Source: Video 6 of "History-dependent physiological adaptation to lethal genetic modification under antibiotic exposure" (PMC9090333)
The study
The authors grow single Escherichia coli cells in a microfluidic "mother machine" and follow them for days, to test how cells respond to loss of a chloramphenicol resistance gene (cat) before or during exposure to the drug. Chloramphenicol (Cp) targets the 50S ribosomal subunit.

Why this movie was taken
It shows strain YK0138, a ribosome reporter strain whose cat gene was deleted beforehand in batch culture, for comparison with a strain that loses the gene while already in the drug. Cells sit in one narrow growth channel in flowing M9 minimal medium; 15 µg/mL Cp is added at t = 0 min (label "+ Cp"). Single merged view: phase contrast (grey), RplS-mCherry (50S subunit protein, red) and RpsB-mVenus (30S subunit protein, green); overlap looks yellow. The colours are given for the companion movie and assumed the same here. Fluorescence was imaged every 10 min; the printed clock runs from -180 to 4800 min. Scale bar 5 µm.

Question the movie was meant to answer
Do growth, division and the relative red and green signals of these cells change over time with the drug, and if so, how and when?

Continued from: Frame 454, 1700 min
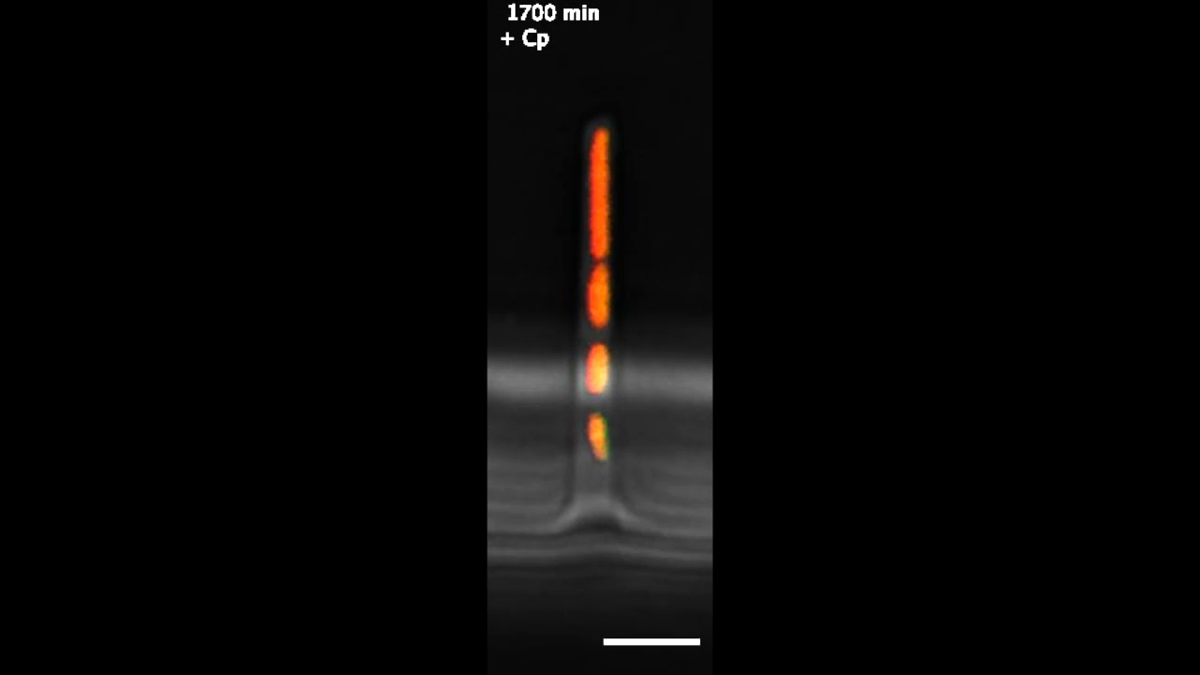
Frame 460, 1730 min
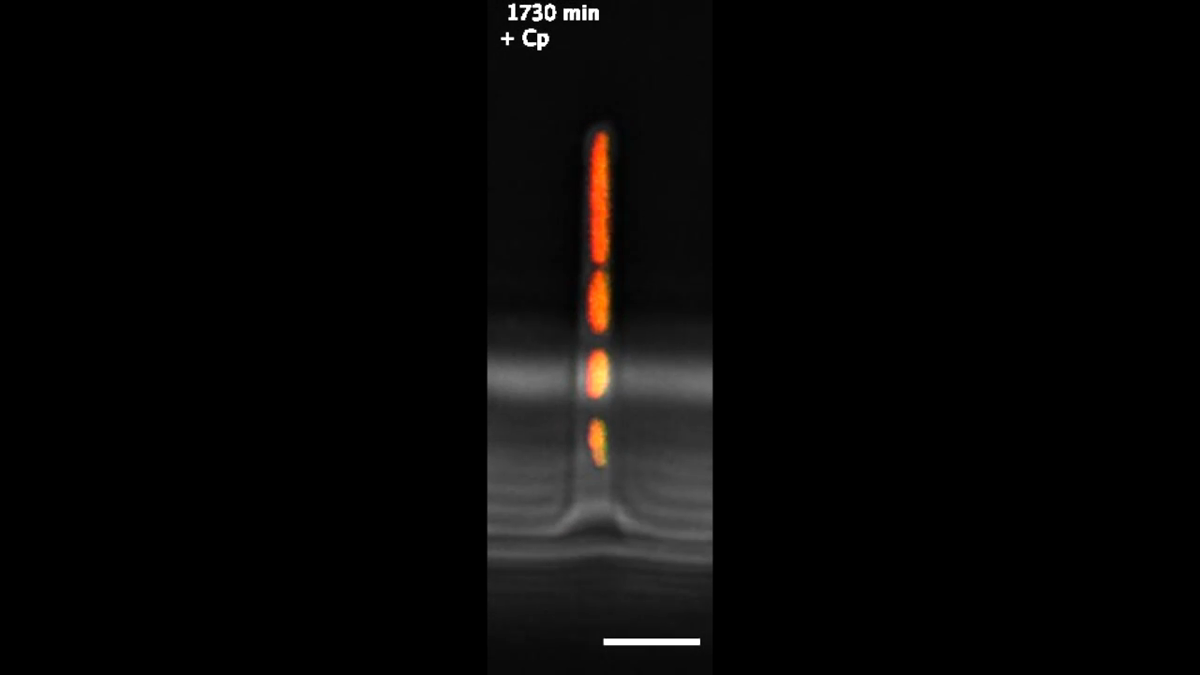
The four cells stay in chloramphenicol arrest almost 29 h into exposure, and this half hour adds no measurable growth, division or loss. The mother holds at about 6.7 µm, no cell constricts, and both open gaps, on either side of the third cell, keep their width. The cells and closed end shift toward the mouth and partly back together, so this is field drift. Even a three-day doubling time would add only about 0.5%, too little to test here.

The outermost cell holds its distance from the third but looks slightly bent, and its outer third is duller than the rest. It is probably still resting against the wall and pivoting slightly, with that end tilted out of focus. Local loss of ribosomes or early envelope damage is possible, but its length and remaining signal are maintained, so there is no clear sign of lysis.

The RplS-mCherry-weighted balance persists, still strongest in the mother, with no further shift.

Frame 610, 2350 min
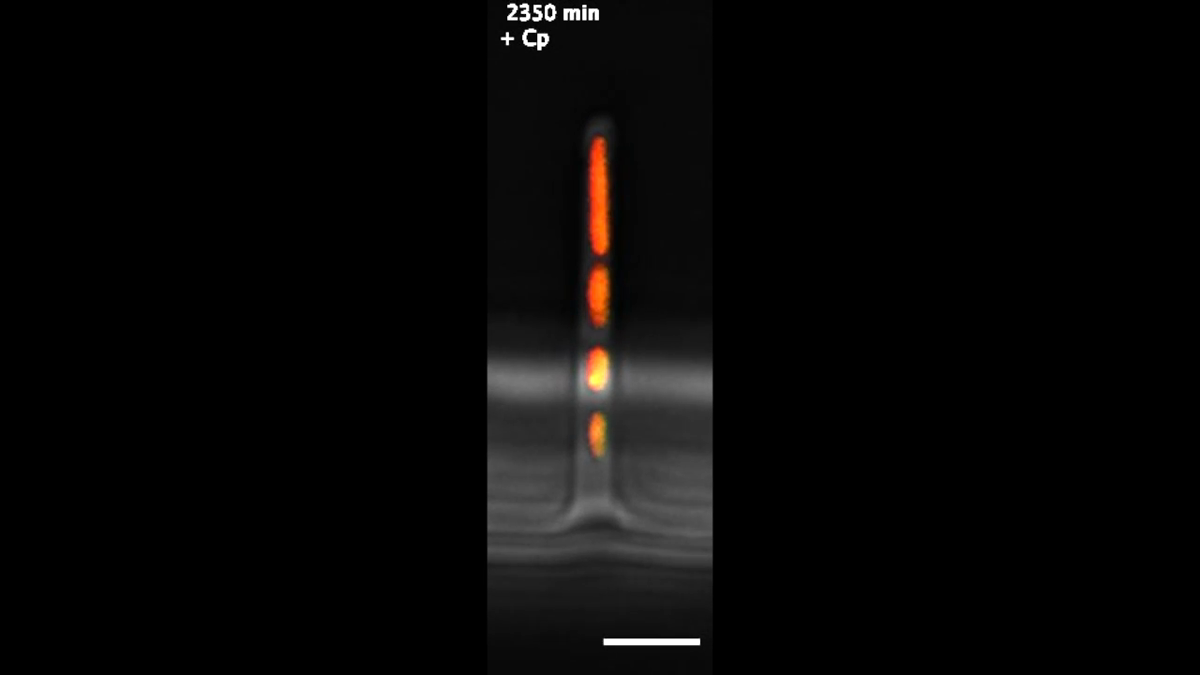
The arrested cells now lose length rather than hold it, and the mother shows this most clearly. Her reporter-filled body shortens from about 6.8 to 6.2 µm, mostly between about 1790 and 1870 min, then nearly stops. Both of her ends draw in: she leaves an empty cap at the closed end and opens a small gap to the second cell. The third cell shortens by roughly 8–10% over the whole period and the outermost by a similar amount, the second by less, so field-wide drift or scaling is an unlikely cause.

The cytoplasm has probably contracted lengthwise. Her body keeps its brightness and does not narrow during the quick step, so fading is an unlikely cause. Water loss alone would be expected to narrow and brighten her, and those signs are missing, although mCherry is near the display ceiling. A small tilt or change of focus could also shorten her outline. Some of her earlier gain may therefore have been reversible swelling rather than growth.

No cell divides or is lost. The balance remains RplS-mCherry-weighted. The third cell's outer end becomes brighter and more compact by about 2350 min, still within the phase-bright band. The outermost cell straightens and keeps its signal, favouring a tilt over damage.

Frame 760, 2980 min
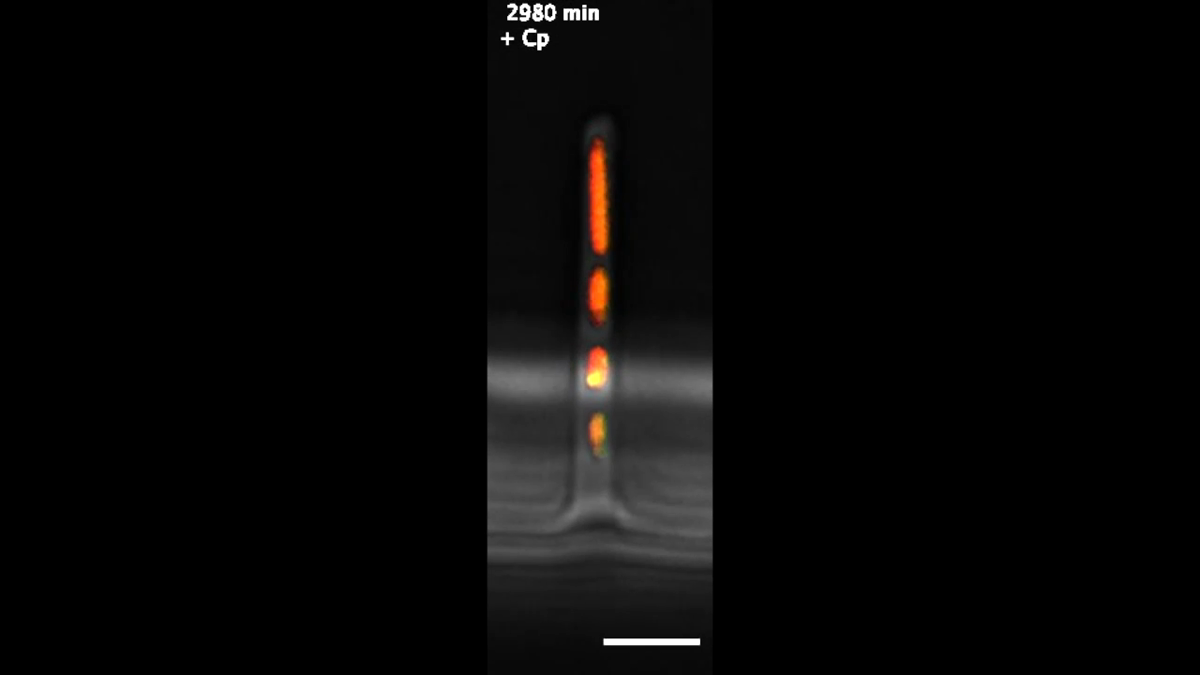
The four cells stay arrested through nearly 50 h of chloramphenicol, and the slow contraction continues mainly at their ends. The mother's reporter-filled body shortens gradually from about 6.2 to 5.9 µm, and her pole at the closed end tapers and dims, most noticeably from about 2670 min. The second cell now shortens from about 3.4 to 3.0 µm and its mouth-facing end dulls. The third shortens slightly. The outermost keeps a faint full-length outline, but its bright part shrinks from about 2.2 to 1.8 µm as its outer end fades.

With protein synthesis blocked, the cells probably cannot replace proteins and ribosomes lost to turnover, and the cytoplasm may be drawing back from the poles. In a companion chloramphenicol movie of another strain, a mother cell's dark phase-contrast body also retreats from the closed end, so such withdrawal need not depend on fluorescent reporters. Bleaching or defocus could still dim these thin ends, so the measured shortening may overstate true shrinkage.

No cell divides, leaves or abruptly loses its signal, which argues against lysis. The RplS-mCherry-weighted balance shows no clear further shift. The third cell's bright outer end is now a compact spot, still within the phase-bright band.

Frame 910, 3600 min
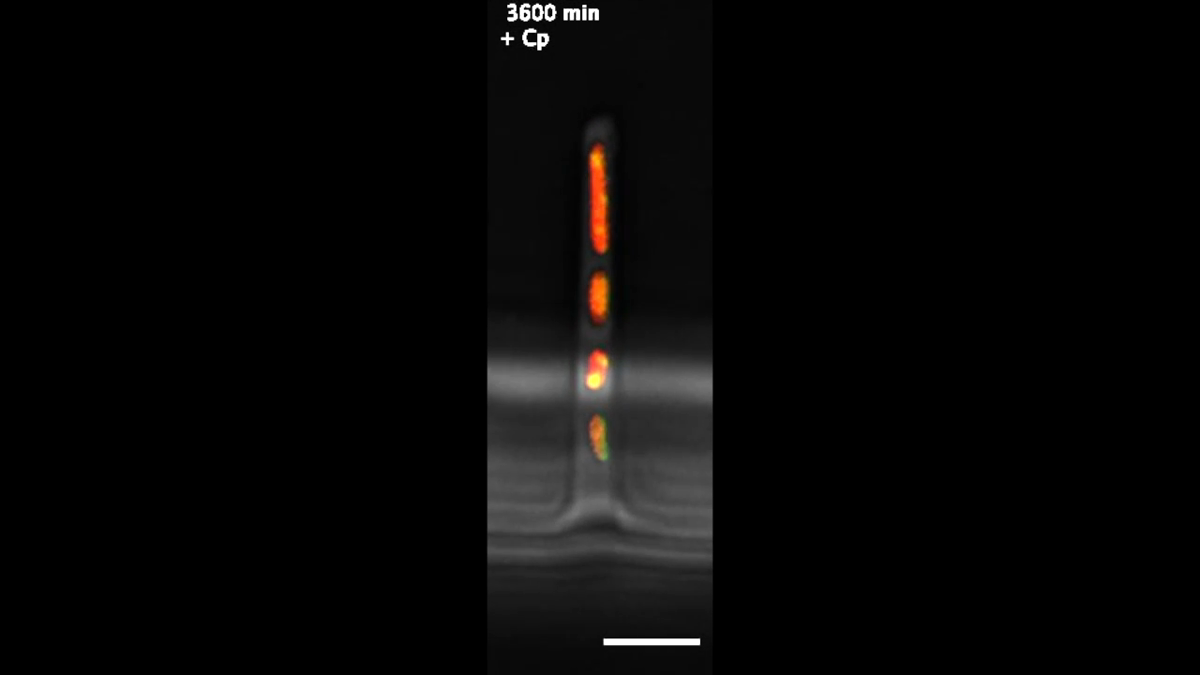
The cells stay arrested at 60 h of chloramphenicol and keep contracting slowly, with no division, loss or sudden lysis. The mother's reporter-filled body shortens from about 5.9 to 5.7 µm, mainly by withdrawing from the closed end, and the second cell from about 3.0 to 2.7 µm. The outermost cell instead recovers its outer end: between about 3200 and 3350 min that end brightens again while the inner half dims, leaving an evenly filled, slightly bent rod. Its earlier fading end was therefore probably tilted out of focus rather than emptied.

The new feature is uneven subunit signal within the mother. Her closed-end pole, tapered and dim before, gains a patch richer in RpsB-mVenus, faint by about 3400 min and clear at 3600 min. She lies outside the phase-bright band, so background light cannot explain it. mVenus itself rises there, by roughly 80% since 3100 min, while it falls slightly in the rest of her body and mCherry in the patch stays bright. The patch therefore forms by gain of mVenus-channel light rather than loss of mCherry. With synthesis blocked, mVenus protein is probably gathering at the pole, perhaps as an aggregate, though autofluorescence could contribute.

The third cell's compact bright end and smaller side spot occupy only part of its body within the band, so the earlier purely optical explanation now looks too strong for this cell. Most of the mother remains RplS-mCherry-weighted.

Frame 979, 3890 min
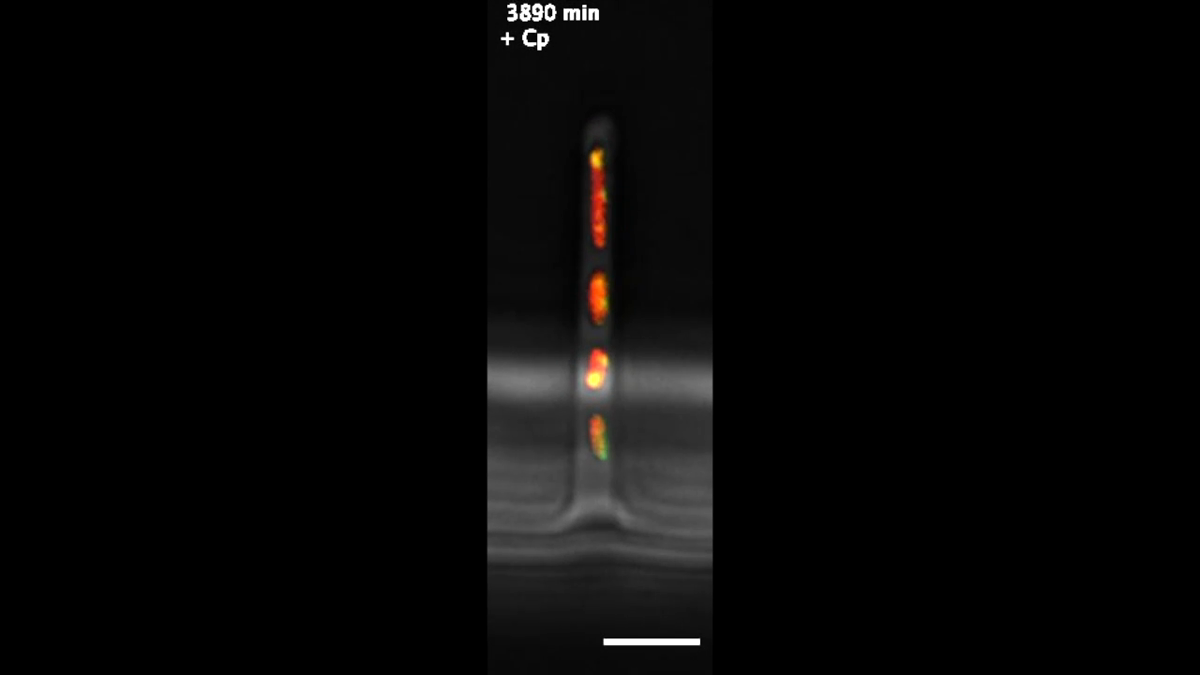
The mother has probably lost the integrity of her envelope. Until 3840 min she keeps her length and a bright body, while the RpsB-mVenus-richer patch at her closed-end pole sharpens. By 3890 min her body has dimmed abruptly, narrowed and turned grainy, and its filled length has dropped from about 5.6 to 5.1 µm. A fall within 50 min, after days of slow change, fits a breach that lets cytoplasmic protein leak out better than turnover or bleaching. The other three cells hold their length and brightness, which argues against a field-wide focus or illumination change.

The polar patch stays bright through this loss, so its reporter is held in place. That supports the aggregate interpretation over a patch of freely diffusing protein. The remaining body signal is RplS-mCherry-weighted, perhaps subunits too large or too tightly bound to escape quickly.

This is the first evidence for death rather than stasis, but it is partial: her outline has not burst, and a sudden tilt of her body remains possible.

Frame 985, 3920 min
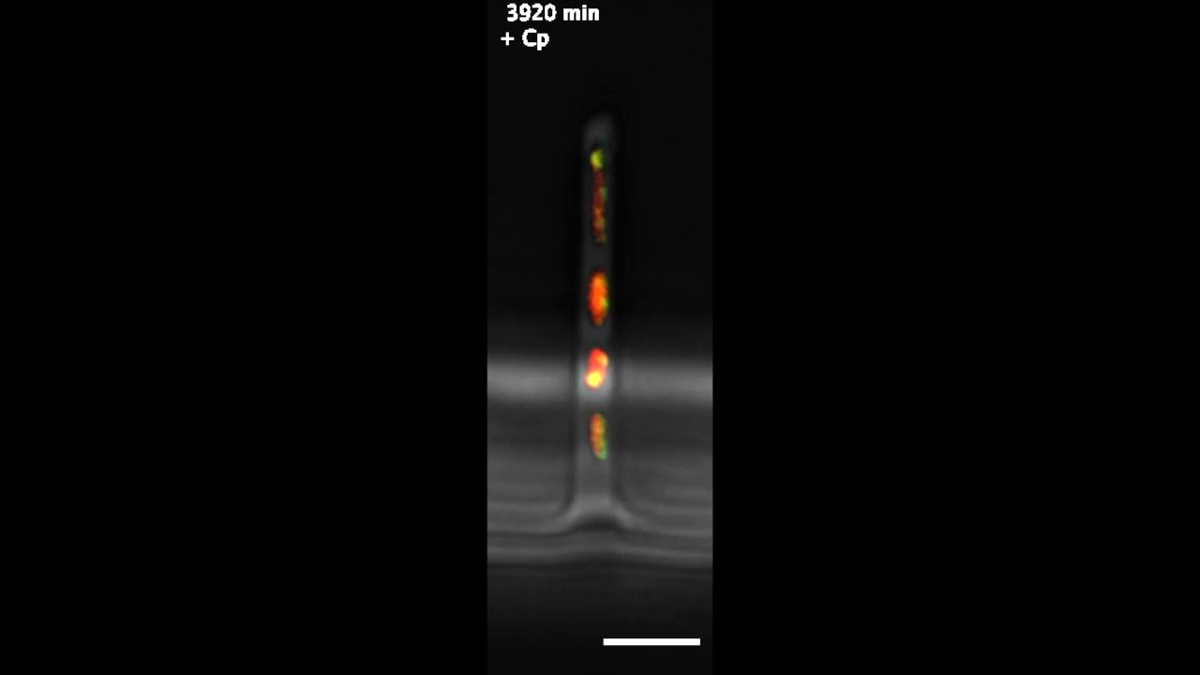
The mother keeps losing her contents, which strengthens the case for envelope failure and death. Her body fades stepwise in every frame from 3890 to 3920 min, leaving a thin, speckled remnant of nearly the same length (about 5 µm). Fading in place argues against the sudden tilt considered earlier, and the steady brightness of the other three cells rules out general bleaching or defocus. Loss over tens of minutes suggests a slow leak through a limited breach rather than a burst, perhaps as ribosomes fall apart and their pieces escape or are degraded.

RplS-mCherry now disappears fastest. Her body loses most of it, and the polar patch shifts toward RpsB-mVenus while keeping its position and size. This corrects the idea that the remaining 50S reporter was too large or tightly bound to escape quickly. The patch probably holds aggregated mVenus protein, though autofluorescence could contribute. The other three cells remain arrested and intact in outline.

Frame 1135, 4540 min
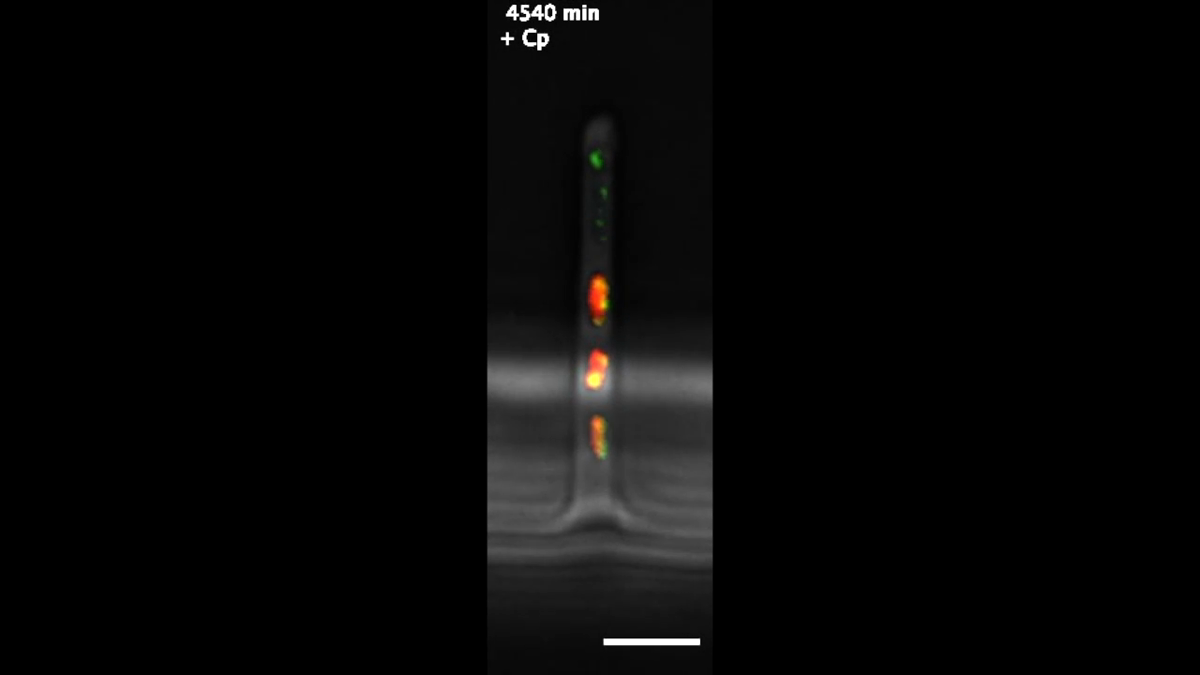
The mother is now almost certainly dead: her body has lost essentially all visible RplS-mCherry by about 3980 min, only 60 min after her last dim, speckled stage, and none returns. What remains is the polar patch and a few faint mVenus-channel specks, spread over about 4.5 µm and fading slowly through 4540 min. Their nearly fixed positions suggest material trapped in a collapsed envelope or stuck to its remains, rather than soluble 30S subunits.

The patch also loses its mCherry, so it did not retain both reporters equally, while its mVenus-channel signal fades by only about a quarter. Because that signal had been gathering at the pole before she failed, aggregated mVenus protein remains a good explanation, but autofluorescence of dead material could contribute and should be held open.

Her neighbours do not follow. All three keep their position, length within measurement error and RplS-mCherry-weighted signal for over ten hours, so death strikes individual cells. The second cell's mVenus-rich side spot, faintly visible since about 3800 min, sharpens by about 4140 min and persists. Its growing contrast is hard to explain by misregistration, which stays constant, and fits protein clustering.

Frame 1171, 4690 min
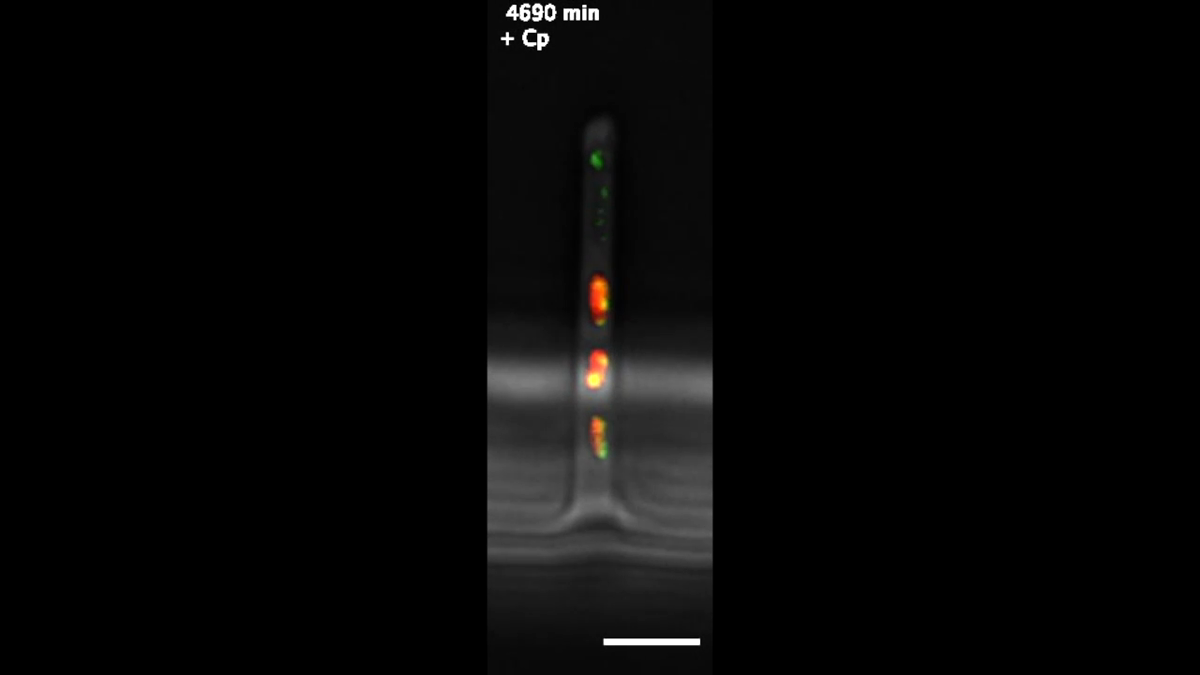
The three surviving-looking cells remain arrested after 78 h of chloramphenicol, and the dead mother does not change further. No cell grows, divides, moves or is lost over these 150 min, and the RplS-mCherry-weighted balance persists with no sign of correction. The mother's polar patch and faint specks stay in place without regaining RplS-mCherry, and any fading is within frame-to-frame flicker.

The persistence itself is informative. The third cell keeps its compact bright end and smaller side spot, and the second keeps its mVenus-rich side spot. In growing *E. coli*, even translating ribosomes diffuse at about 0.02 µm²/s [PMC4488752], enough to cross a cell this short within minutes, so such lasting unevenness suggests protein that is clustered, or a cytoplasm too compacted to mix. The phase-bright band and channel misregistration still contribute. The outermost cell's mouth-facing end is also steadily richer in mVenus than its inner end, mainly because it holds less mCherry, and shows no new shift. Intact outlines cannot show whether these cells could still recover.

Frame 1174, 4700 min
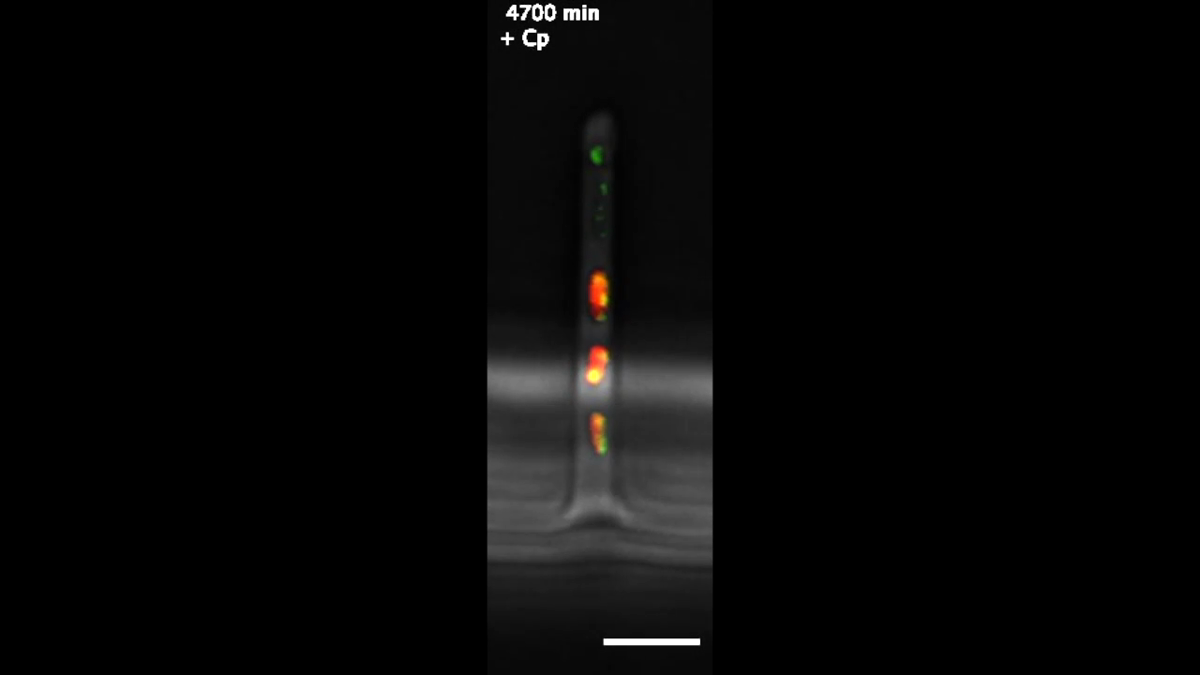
The three surviving-looking cells stay in chloramphenicol arrest, and ten minutes brings no measurable growth, division, contraction or loss. All of them, the dead mother's polar patch and the channel's closed end shift together by about 0.2 µm away from the mouth, so this is field drift rather than cell movement.

The drift offers a small test of the third cell's compact bright end. The phase-bright band hardly moves, yet the spot travels with the cell, keeping its size and brightness as it slides slightly off the band's centre. That modestly favours clustered reporter protein inside the cell over background light, although the shift is small relative to the band's width.

The RplS-mCherry-weighted balance persists, as do the second cell's side spot and the outermost cell's slightly mVenus-rich tip. The mother's faint specks change only within flicker and regain no RplS-mCherry, consistent with death.

